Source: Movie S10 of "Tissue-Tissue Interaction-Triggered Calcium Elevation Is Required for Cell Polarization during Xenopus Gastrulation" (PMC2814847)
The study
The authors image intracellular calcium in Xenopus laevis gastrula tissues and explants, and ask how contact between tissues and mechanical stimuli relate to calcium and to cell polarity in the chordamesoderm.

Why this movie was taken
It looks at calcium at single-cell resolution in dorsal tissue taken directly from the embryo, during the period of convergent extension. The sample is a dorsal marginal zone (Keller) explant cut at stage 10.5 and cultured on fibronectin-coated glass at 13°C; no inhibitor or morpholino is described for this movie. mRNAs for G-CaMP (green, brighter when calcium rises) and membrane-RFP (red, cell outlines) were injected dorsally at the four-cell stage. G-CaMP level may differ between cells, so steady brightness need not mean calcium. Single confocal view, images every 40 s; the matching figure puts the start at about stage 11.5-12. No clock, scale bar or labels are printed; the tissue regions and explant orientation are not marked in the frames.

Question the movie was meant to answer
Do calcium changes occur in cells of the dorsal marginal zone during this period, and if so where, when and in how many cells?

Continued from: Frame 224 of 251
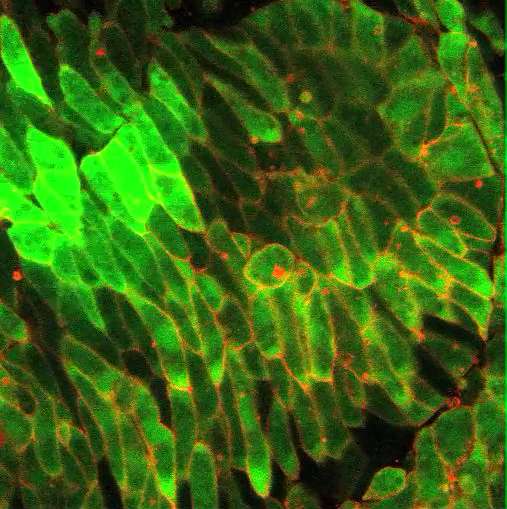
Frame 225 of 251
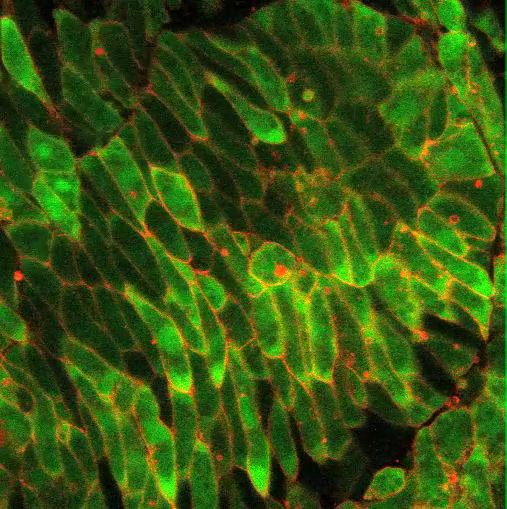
The fifth large multicellular calcium transient is over: G-CaMP falls to near baseline across most of the left and upper-left patch within 40 s, on both sides of the cleft, so the visible event lasts under 80 s. Like the first and third flashes, it ends in nearly all these cells together, which fits release or entry stopping while pumps clear the cytosol.

Clearance is not quite uniform. Two adjoining core cells, in the place of the presumed daughters, are still above baseline and show a bright round spot, probably the nucleus. The spots were already brighter than their cytoplasm before the flash, so reporter enrichment there explains them better than slow nuclear clearance. The elongated cell at the upper-left edge also keeps residual signal.

The cells move as the calcium falls. Most keep their outlines and neighbours, but profiles across the patch look on average about 4% larger than before the flash and shift about one and a half times as far as the rest of the sheet. Contraction nearby that thickens or tilts the layer, or relaxation of these cells, could do this. No narrowing is evident within the patch, and no new cells flash beyond it.

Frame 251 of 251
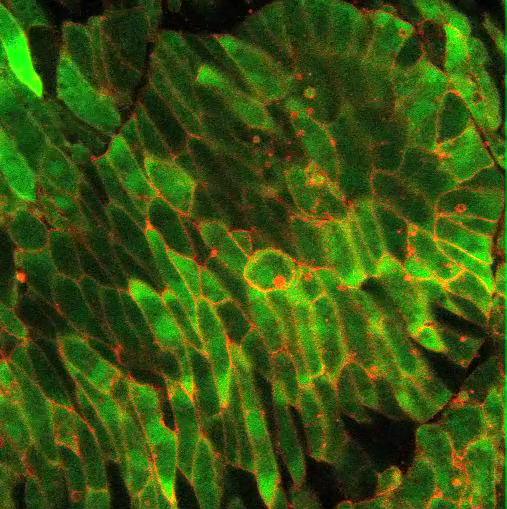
The upper-left sheet fires twice more before the movie ends. A sixth large calcium transient, about 10 minutes after the fifth, lights a scattered group of a dozen or more cells at frame 239: the elongated edge cell, the core of the fifth flash including the presumed daughters, and cells across the cleft up to the margin. All but the edge cell are near baseline in the next image. Membrane-RFP outlines shift sharply at frames 239 and 240, with some cells showing larger, differently shaped profiles, then largely return by frame 241. The tissue therefore moves briefly with the flash, by contraction or a tilt it causes, and settles back. The displacement after the fifth flash had likewise faded by frame 228.

A seventh rise is under way at frame 251, 8 minutes later. The elongated edge cell doubles its signal within 40 s; a left-edge cell and one across the cleft brighten too, with faint cells between them. The core barely responds this time, so the responding group shifts between events. The fall is not seen.

Beside the central membrane-RFP tangle, far from these groups, one dim cell fires alone at frame 238, for a single image.

Oblique alignment persists while a slit opens right of centre. Overall, calcium rises are brief and episodic, in single cells across the sheet and in groups, the large ones all on the left. A causal link to intercalation remains untested here.

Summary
Dorsal marginal zone cells repack and elongate while calcium rises briefly and episodically in some of them. At first, cells are rounded or polygonal with little common orientation. An oblique axis, first evident in the upper left, spreads across the upper half by about 50 min (frame 78) and strengthens to 167 min, as expected of intercalation, although the explant's orientation is unmarked. Cells also exchange neighbours, enter the plane, probably divide and remodel gaps.

G-CaMP shows single-cell transients from early on, at about 16, 28, 59, 61, 86, 120, 128 and 158 min, in many parts of the sheet. A small cluster right of centre fires at 38 min. From 89 min, groups of about ten to thirty cells flash together on the left, again at about 111, 131, 136, 149, 159 and 167 min. Nearly all events appear in one image and are gone in the next, so most last under 80 s and the longest under 2 min; calcium release or entry is probably followed by rapid pumping. In the 136 min event the bright area nearly doubles between two images, spreading inward from the left, so at least one group event behaves as an intercellular wave. Gap junctions, secreted ATP or shared stretch could coordinate the groups. In the paper's needle-push movie, calcium passes from the touched cell to a few neighbours, so mechanical triggering is plausible; the present movie cannot choose. No lasting contraction is evident, but cells in several flashing patches shift briefly and settle back.

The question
Yes: calcium changes occur throughout this period. Clear single-cell transients are at frames 25, 43, 89, 93, 130, 181, 188, 193, 210 and 238. Multicellular transients are at frame 58 (about four to six cells, right of centre) and frames 135, 168, 198, 205–206, 224 and 239 (several to thirty or so cells in left, upper-left and lower-left tissue). A further rise at frame 251 has no visible fall. Large events are irregular, about 20 min apart at first and then 5 to 13 min apart.

The movie answers occurrence and timing clearly, but location and number only partly. Tissue regions are unmarked, patches reach the view's edge, and low reporter expression may hide responders. Because typical events fill a single image, 40 s sampling probably misses some. It does not test what calcium does.

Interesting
1. The elongated upper-left cell fires alone about 3 min before the first large flash (frame 130, then 135) and joins those at 198, 224, 239 and 251, but not 168 or 205–206. A corner cell beside it fires alone about 3 min before the third (frame 193, then 198). This corner could be highly excitable, though it cannot start every event. Confidence is low. Test: image every second or faster, ablate these cells, and block gap junctions or ATP receptors.

2. Central and lower-right cells become steadily better aligned with no large group flash, only the small cluster event at frame 58 and isolated single-cell flashes. Repeated large flashes may therefore not be needed locally for alignment, though brief, low-level or earlier calcium remains possible. Confidence is moderate. Test: track cell orientation against calcium history, with wider imaging and acute calcium buffering.

3. After several large flashes, clearest at frames 168, 224 and 239, membranes in the patch shift up to about twice as far as elsewhere and then recover within a few minutes. A brief contraction could do this; in other Xenopus gastrula tissue, ectoderm contracts transiently when exposed to cell lysate or nucleotides such as ATP (PMC12516192). Tilt through one optical plane is an alternative. Confidence is moderate for movement, low for contraction. Test: rapid z-stacks with a myosin reporter.

4. A cell on the left rounds and probably divides (frames 179–195), and both presumed daughters join the flash at frame 198. Division may spare or quickly restore signalling competence. Confidence is moderate for division, low for generality. Test: add a histone marker and follow many divisions with dye-coupling assays.

